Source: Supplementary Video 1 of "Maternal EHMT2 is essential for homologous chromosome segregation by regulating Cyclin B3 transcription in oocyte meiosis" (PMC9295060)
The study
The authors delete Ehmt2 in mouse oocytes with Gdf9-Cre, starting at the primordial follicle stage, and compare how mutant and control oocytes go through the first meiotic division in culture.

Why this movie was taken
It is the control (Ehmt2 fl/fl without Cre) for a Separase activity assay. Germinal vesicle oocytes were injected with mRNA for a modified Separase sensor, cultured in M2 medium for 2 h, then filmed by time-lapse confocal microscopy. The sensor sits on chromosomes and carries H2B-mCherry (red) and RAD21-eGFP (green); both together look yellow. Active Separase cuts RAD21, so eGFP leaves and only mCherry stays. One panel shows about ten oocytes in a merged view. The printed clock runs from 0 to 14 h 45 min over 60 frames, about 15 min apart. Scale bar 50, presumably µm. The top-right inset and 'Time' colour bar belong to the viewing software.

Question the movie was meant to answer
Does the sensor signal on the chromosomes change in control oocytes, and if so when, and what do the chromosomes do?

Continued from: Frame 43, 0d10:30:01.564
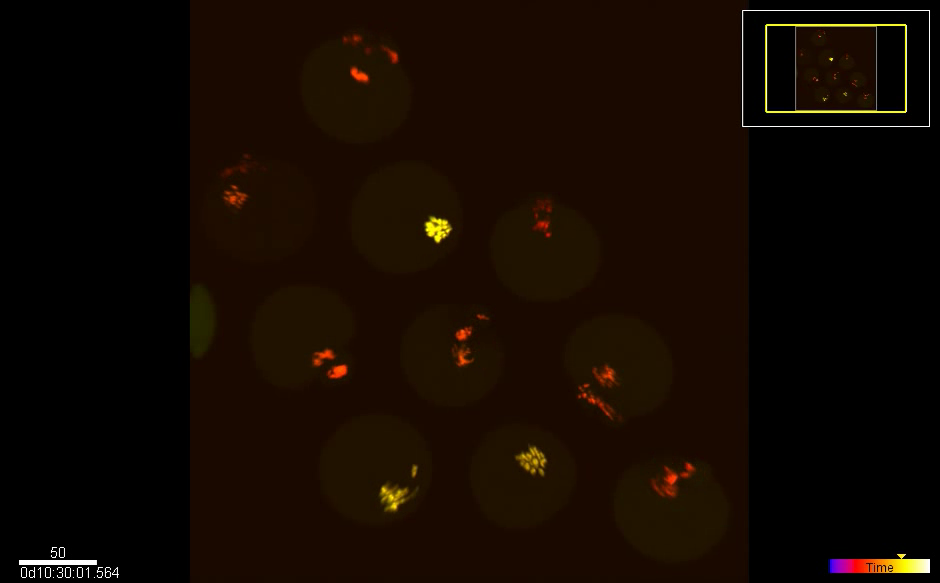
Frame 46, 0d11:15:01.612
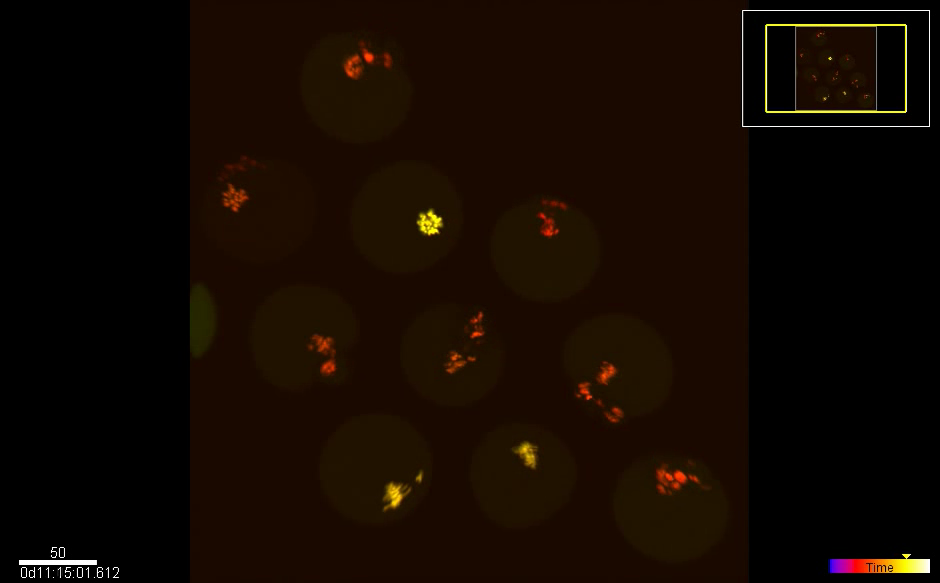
The seven oocytes that have cleaved the sensor are reorganising their chromosomes after homolog separation, most likely as microtubules rebuild a spindle for meiosis II. In the uppermost oocyte the retained clump opens into a curve by 11 h and then a rounded, partly hollow group, perhaps chromosomes spreading around a young spindle. The central oocyte's retained set loosens into distinct bodies, one lying apart by 11 h 15 min. None shows a clear metaphase II plate.

The seventh oocyte's outer set spreads into an arc at the cell's edge, as in earlier dividers, and a strand reaching from its inner set shortens, probably a late chromosome or arm being drawn in. The right middle-row oocyte's polar-body chromosomes split into two clumps linked by a thin thread, suggesting poor spindle control there.

Separase still appears inhibited in the remaining three, which keep RAD21-eGFP. The lower middle oocyte's group narrows, through alignment or tilting, and the lower left's stray has not rejoined. The second row's middle group moves about 6 µm from the cortex it had approached back toward the cell centre, so its position near the cortex was not held.

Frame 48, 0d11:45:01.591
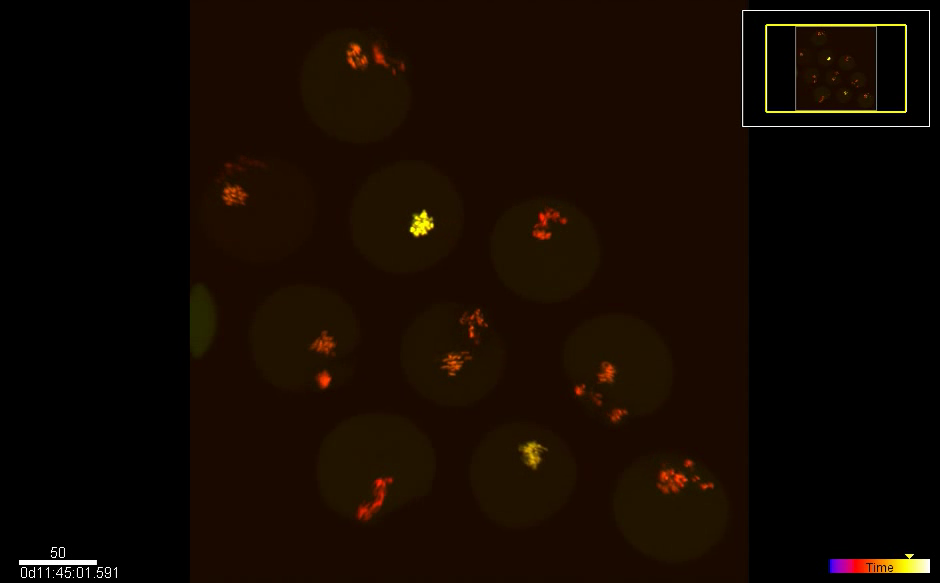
Separase switches on in an eighth oocyte, the lower left one, between 11 h 15 min and 11 h 30 min. Its chromosomes lose RAD21-eGFP within that interval, although a bivalent still lay apart just beforehand, a second case in which a stray did not hold Separase off. Homologs seem to part untidily: two curved, nearly parallel bands form, then by 11 h 45 min an S-shaped mass with no clean gap, perhaps because of laggards or an oblique spindle.

In the central oocyte, the retained chromosomes draw in their outlier and line up as parallel, elongated bodies, the best sign yet of sister kinetochores being pulled apart on a meiosis II spindle. The upper left oocyte's retained set also becomes more orderly. The left middle-row oocyte's polar-body chromosomes compact into a ball and move from about 15 to 23 µm away from the retained set.

In the seventh oocyte, the outer set is drawn back about 6 µm from the cell's edge and curls against the inner set, so polar-body extrusion may be failing. The last two oocytes keep RAD21-eGFP and undivided groups; the second row's middle one lets its chromosomes move further in, to about 10 µm from the cell centre.

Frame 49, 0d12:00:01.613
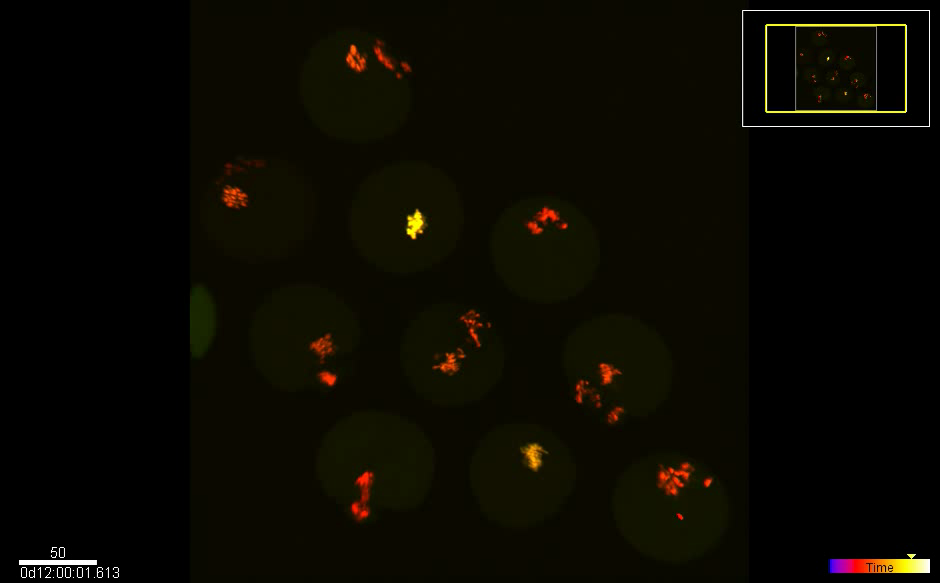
The eighth oocyte, the lower left one, is now pulling its homologs apart in anaphase I and beginning to extrude a polar body. Its S-shaped mass has become two clumps about 18 µm apart, the outer one reaching past the cell's edge where the cortex is notched beside it. A chromosome strand joins the clumps, probably laggards or still-linked chromosomes being stretched by the elongating spindle, so separation remains incomplete.

The last two oocytes keep RAD21-eGFP and undivided bivalents. The sensor balance looks different in every oocyte because the whole field's H2B-mCherry rendering changes in this frame, so it does not indicate early cleavage. The second row's middle group narrows, through alignment or tilting.

Meiosis II spindles still look unsettled. The uppermost oocyte's retained chromosomes draw into a narrower group of parallel bodies, a possible plate, while the central oocyte's orderly row loosens, so its alignment was not stable. The seventh oocyte's chromosomes merge into one arch lying inside a smoothly rounded cell outline, strengthening the suspicion that its polar body has been drawn back.

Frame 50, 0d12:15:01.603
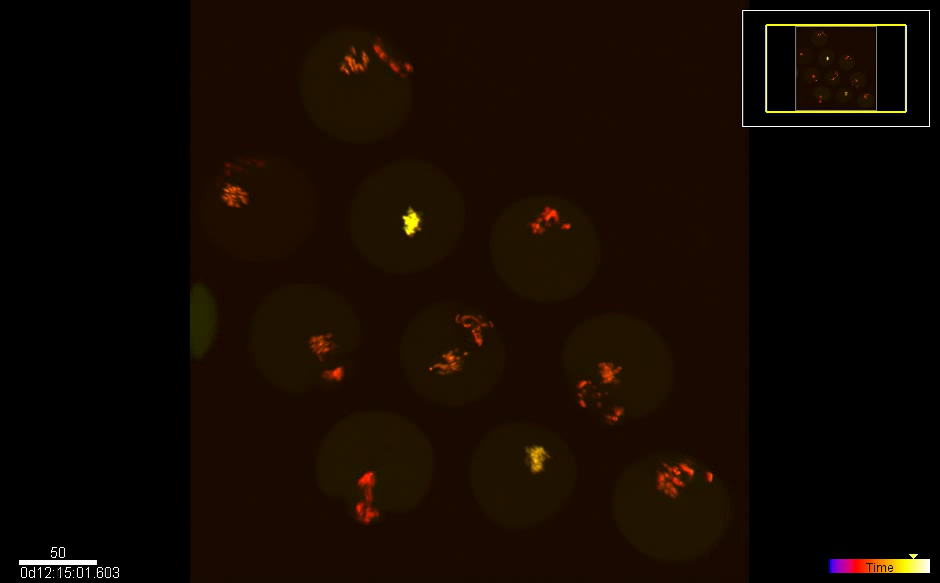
Separase still appears inhibited in the last two oocytes: the lower middle one keeps its bivalents as one group with RAD21-eGFP, and the second row's middle oocyte keeps a compact, eGFP-rich mass.

In the lower left oocyte, anaphase I advances slowly: its two clumps lie only slightly farther apart, about 19 µm, and a chromosome strand still joins them across the notched cortex. Sensor cleavage has therefore not yet produced a clean separation, perhaps because lagging or entangled chromosomes resist the elongating spindle.

Meiosis II alignment remains unstable. The uppermost oocyte's possible plate loosens into spread, parallel bodies, through chromosome movement or spindle turning. The left middle-row oocyte's retained chromosomes look more parallel, as early sister-kinetochore tension might produce. In the lower right oocyte, one outlying body stays apart from the main group.

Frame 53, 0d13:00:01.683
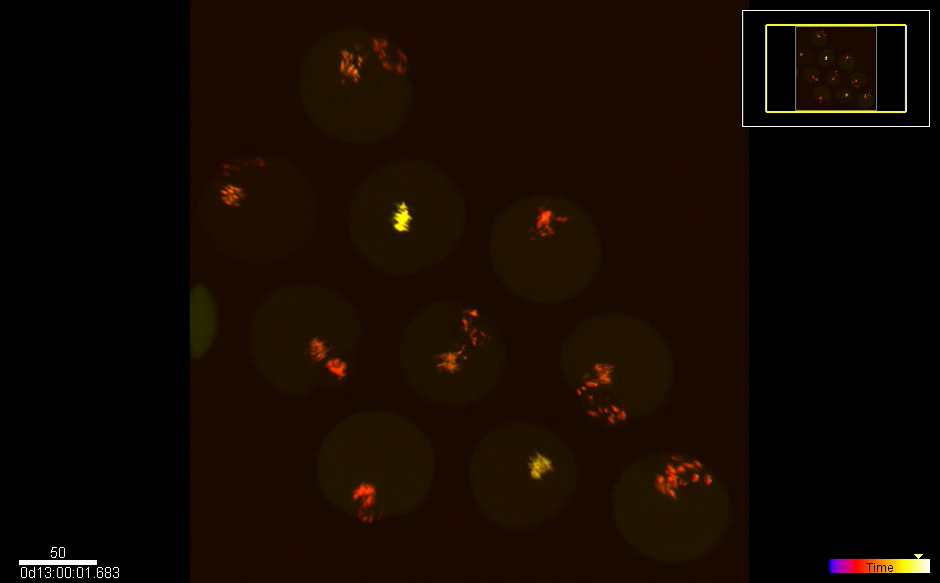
Polar-body extrusion appears to be failing in the lower left oocyte. Between 12 h 15 min and 13 h, the chromosomes lying beyond its edge shrink to a remnant, the inner mass grows, and the notch in the cortex fills in. Ring constriction squeezing the midzone could shorten the gap too, but the shrinking outer set fits chromosomes being pulled back into the oocyte through an unsealed division, although some may have left focus.

In several earlier dividers, retained chromosomes have gained more eGFP than their polar-body partners: about 0.4 of the mCherry signal against 0.2–0.3 in the uppermost and central oocytes. Oocyte cytoplasm probably still translates sensor, and renewed Separase inhibition for meiosis II would let it stay uncut; other mouse oocytes re-accumulate securin on entering meiosis II [PMC8629431].

The uppermost oocyte's retained chromosomes realign into parallel bodies, while polar-body chromosomes in the central oocyte scatter.

The last two oocytes keep RAD21-eGFP. The second row's middle plate moves about 6 µm farther, reaching the cell centre, and shows parallel bivalents, yet remains undivided.

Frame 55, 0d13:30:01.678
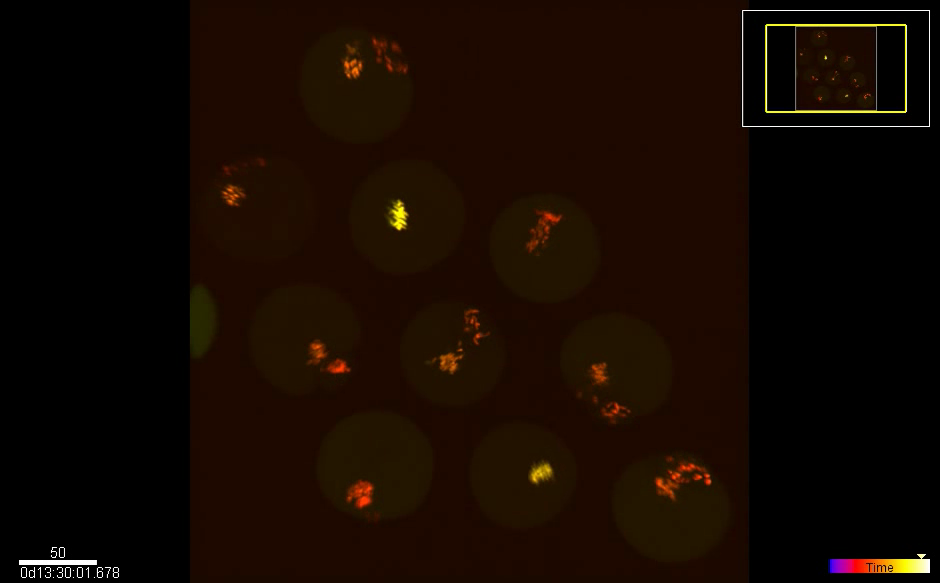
Separase still appears inhibited in the last two oocytes, whose bivalents remain whole and under probable spindle tension. The lower middle oocyte draws a rounded group into a short row of parallel bivalents, and the second row's middle oocyte holds its plate near the cell centre. Both keep RAD21-eGFP at 13 h 30 min, so alignment can precede cleavage by a long and variable delay.

In the seventh oocyte, the merged arch has unrolled into a continuous band, about 28 µm long, running inward from the cortex and wholly inside a rounded cell outline. With no gap between sets more than three hours after cleavage, polar-body extrusion has probably failed or reversed. In the lower left oocyte, almost nothing remains beyond the cell's edge and the inner mass has rounded up. Its total H2B-mCherry has hardly fallen, so the outer chromosomes have probably rejoined the inner ones instead of leaving focus.

In the lower right oocyte, the inner clump separates visually from the arc and carries more eGFP relative to mCherry, supporting some uncut sensor on retained chromosomes. The right middle-row oocyte's retained set tightens into a short bar, but one observation does not establish a stable meiosis II plate.

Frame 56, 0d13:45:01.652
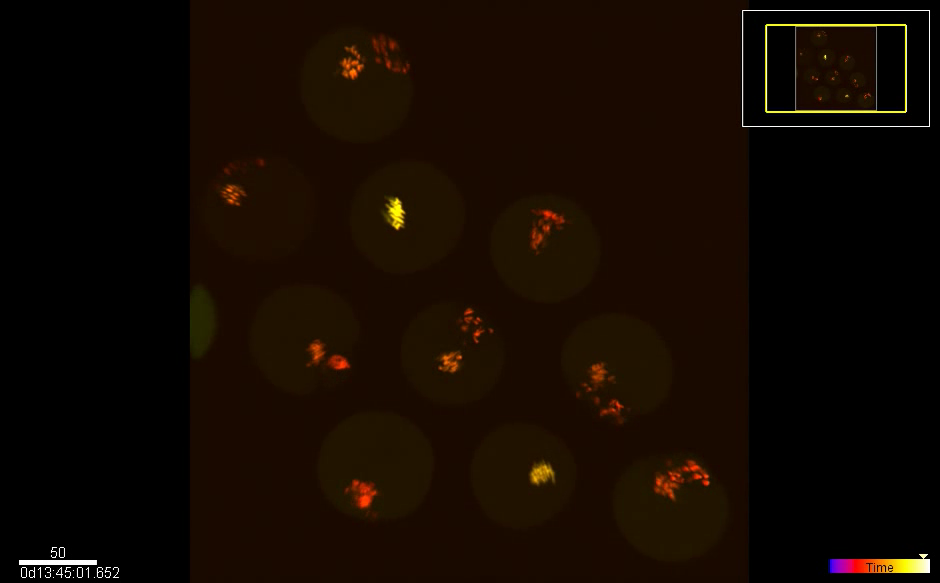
The last two oocytes still appear to hold Separase inactive: the second row's middle oocyte and the lower middle one keep RAD21-eGFP on compact plates of parallel bivalents, which shift only slightly.

Among the oocytes that have divided, retained chromosomes are still being moved, probably on meiosis II spindles. The central oocyte draws its two trailing pieces into one group of short parallel bodies, while its polar-body chromosomes break into more scattered pieces, as if only the retained set has effective spindle control. The right middle-row oocyte's short bar loosens, so it was not a stable plate, and several bodies now lie between its two sets, either polar-body chromosomes dispersing or retained ones left behind.

The seventh oocyte's continuous band bends again into a cortical bar and an inner limb that still nearly touch, so polar-body extrusion remains doubtful. In the lower left oocyte, the rounded mass loosens within one interval. Its eGFP is still low, near 0.2 of the mCherry signal, but this is more than just after anaphase, so uncut sensor seems to be returning there too, behind the earlier dividers.

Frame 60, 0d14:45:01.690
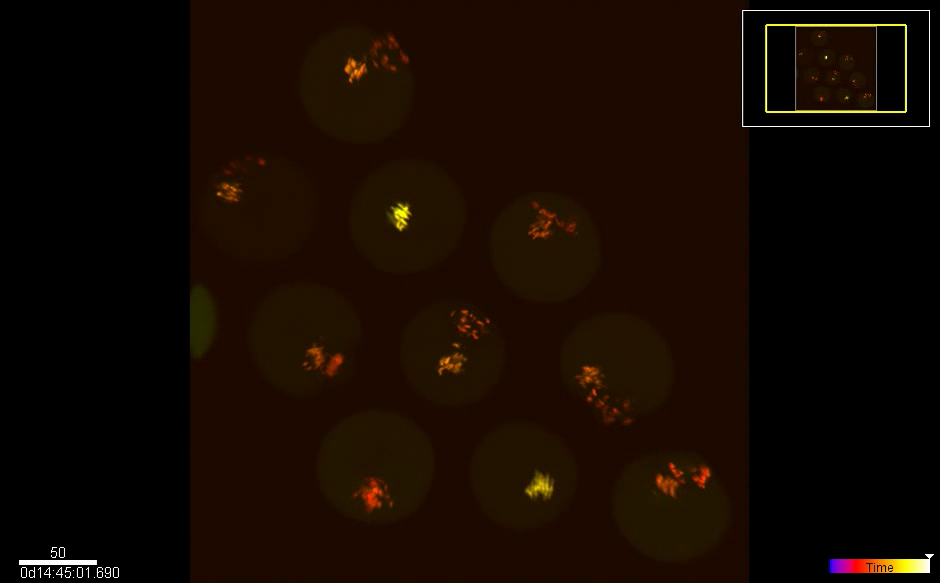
Two of the ten oocytes end the recording in metaphase I with Separase apparently still inhibited: the second row's middle oocyte and the lower middle one keep RAD21-eGFP on undivided, parallel bivalents. The other eight lost it between about 7 h 45 min and 11 h 30 min, so alignment alone does not set the switch. Persistent checkpoint signalling or incomplete APC/C activation could explain the two holdouts. The second row's middle plate also lies within about 5 µm of the cell centre, although it had been about 20 µm off-centre near the cortex at 10 h 30 min, so spindle migration was not maintained.

In the divided oocytes with a separate outer set, retained chromosomes carry more eGFP relative to mCherry than their polar-body partners, about 0.5 against 0.2–0.3 in the upper left, uppermost and central ones. This side-by-side difference supports newly made sensor staying uncut in the oocyte as Separase is inhibited again. Most retained sets keep rearranging without a lasting meiosis II plate; the upper left one stays the most compact and orderly.

The seventh oocyte's bar and limb form a closed loop, then reopen into inner parallel bodies with a strand toward the cortex, so separation still looks failed. The lower right oocyte's arc divides into two clumps. The lower left's compact mass, now wholly inside the cell outline, loosens into distinct chromosomes.

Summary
In meiosis I, spindle microtubules align bivalents while securin and cyclin B1-CDK1 restrain Separase. APC/C destroys these inhibitors, and Separase cuts arm cohesin so homologs can part. From 0 to about 7 h 30 min, all ten oocytes gathered their bivalents unevenly and reversibly into plates under probable spindle tension, and RAD21-eGFP stayed on the chromosomes; small swings in sensor balance came in all cells together and reflect imaging. Separase then switched on abruptly but asynchronously: in two oocytes by 7 h 45 min, four more by 8 h 30 min, a seventh by 10 h 15 min and an eighth by 11 h 30 min. In each, eGFP fell within one or two frames. Homologs parted at about the same time, and several oocytes formed distinct polar bodies. Retained chromosomes were then rearranged repeatedly, probably on forming meiosis II spindles, and slowly regained some eGFP. In two late dividers, the seventh and the lower left, the outer set reached the cell's edge but was drawn back inside. Two oocytes kept intact sensor and undivided bivalents until 14 h 45 min.

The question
Yes: the sensor changes in eight of ten control oocytes. RAD21-eGFP leaves the chromosomes while H2B-mCherry stays, mostly at 7 h 45 min to 8 h 30 min, with two later. Homologs separate at about the same time. The 7 h 30 to 7 h 45 min frames show the first switch, the lower right oocyte at 8 h 30 min shows partial loss with plates only 9 µm apart, and 9 h 15 min shows cut and uncut oocytes side by side, which argues against bleaching. In the paper's companion movie of Ehmt2-deleted oocytes, all seven keep eGFP to the end. This movie answers the question clearly for these oocytes. It leaves the order of cutting and parting only partly resolved, and has no uncleavable sensor to prove Separase did the cutting. Alone, it cannot show what EHMT2 does.

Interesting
First, eGFP starts returning to retained chromosomes about an hour after cleavage, and by 14 h 45 min reaches about 0.5 of mCherry against 0.2–0.3 on polar-body partners. Newly translated sensor may survive because Separase is inhibited again, or polar bodies may simply receive little new sensor. The difference is fairly certain, the cause is not. Blocking translation after anaphase, or photoconverting old sensor, would test this.

Second, alignment and Separase timing are loosely coupled: the right second-row and lower left oocytes switched on soon after showing displaced bivalents, while two compact plates never did. One of those plates also moved from near the cortex back to the cell centre. The checkpoint may tolerate strays, and the holdouts may have weak APC/C activation or sensor overload. I am moderately sure of the mismatch. Imaging securin and MAD2, adding an MPS1 inhibitor and varying the mRNA dose would separate these.

Third, the seventh and lower left oocytes probably lost their polar bodies again: chromosomes beyond or at the cell's edge moved inward, the outline rounded up, and in the lower left oocyte total mCherry hardly changed. Lagging chromosomes may have blocked cytokinesis. Confidence is moderate, because overlap in depth remains possible. Three-dimensional imaging with spindle and membrane markers would decide.

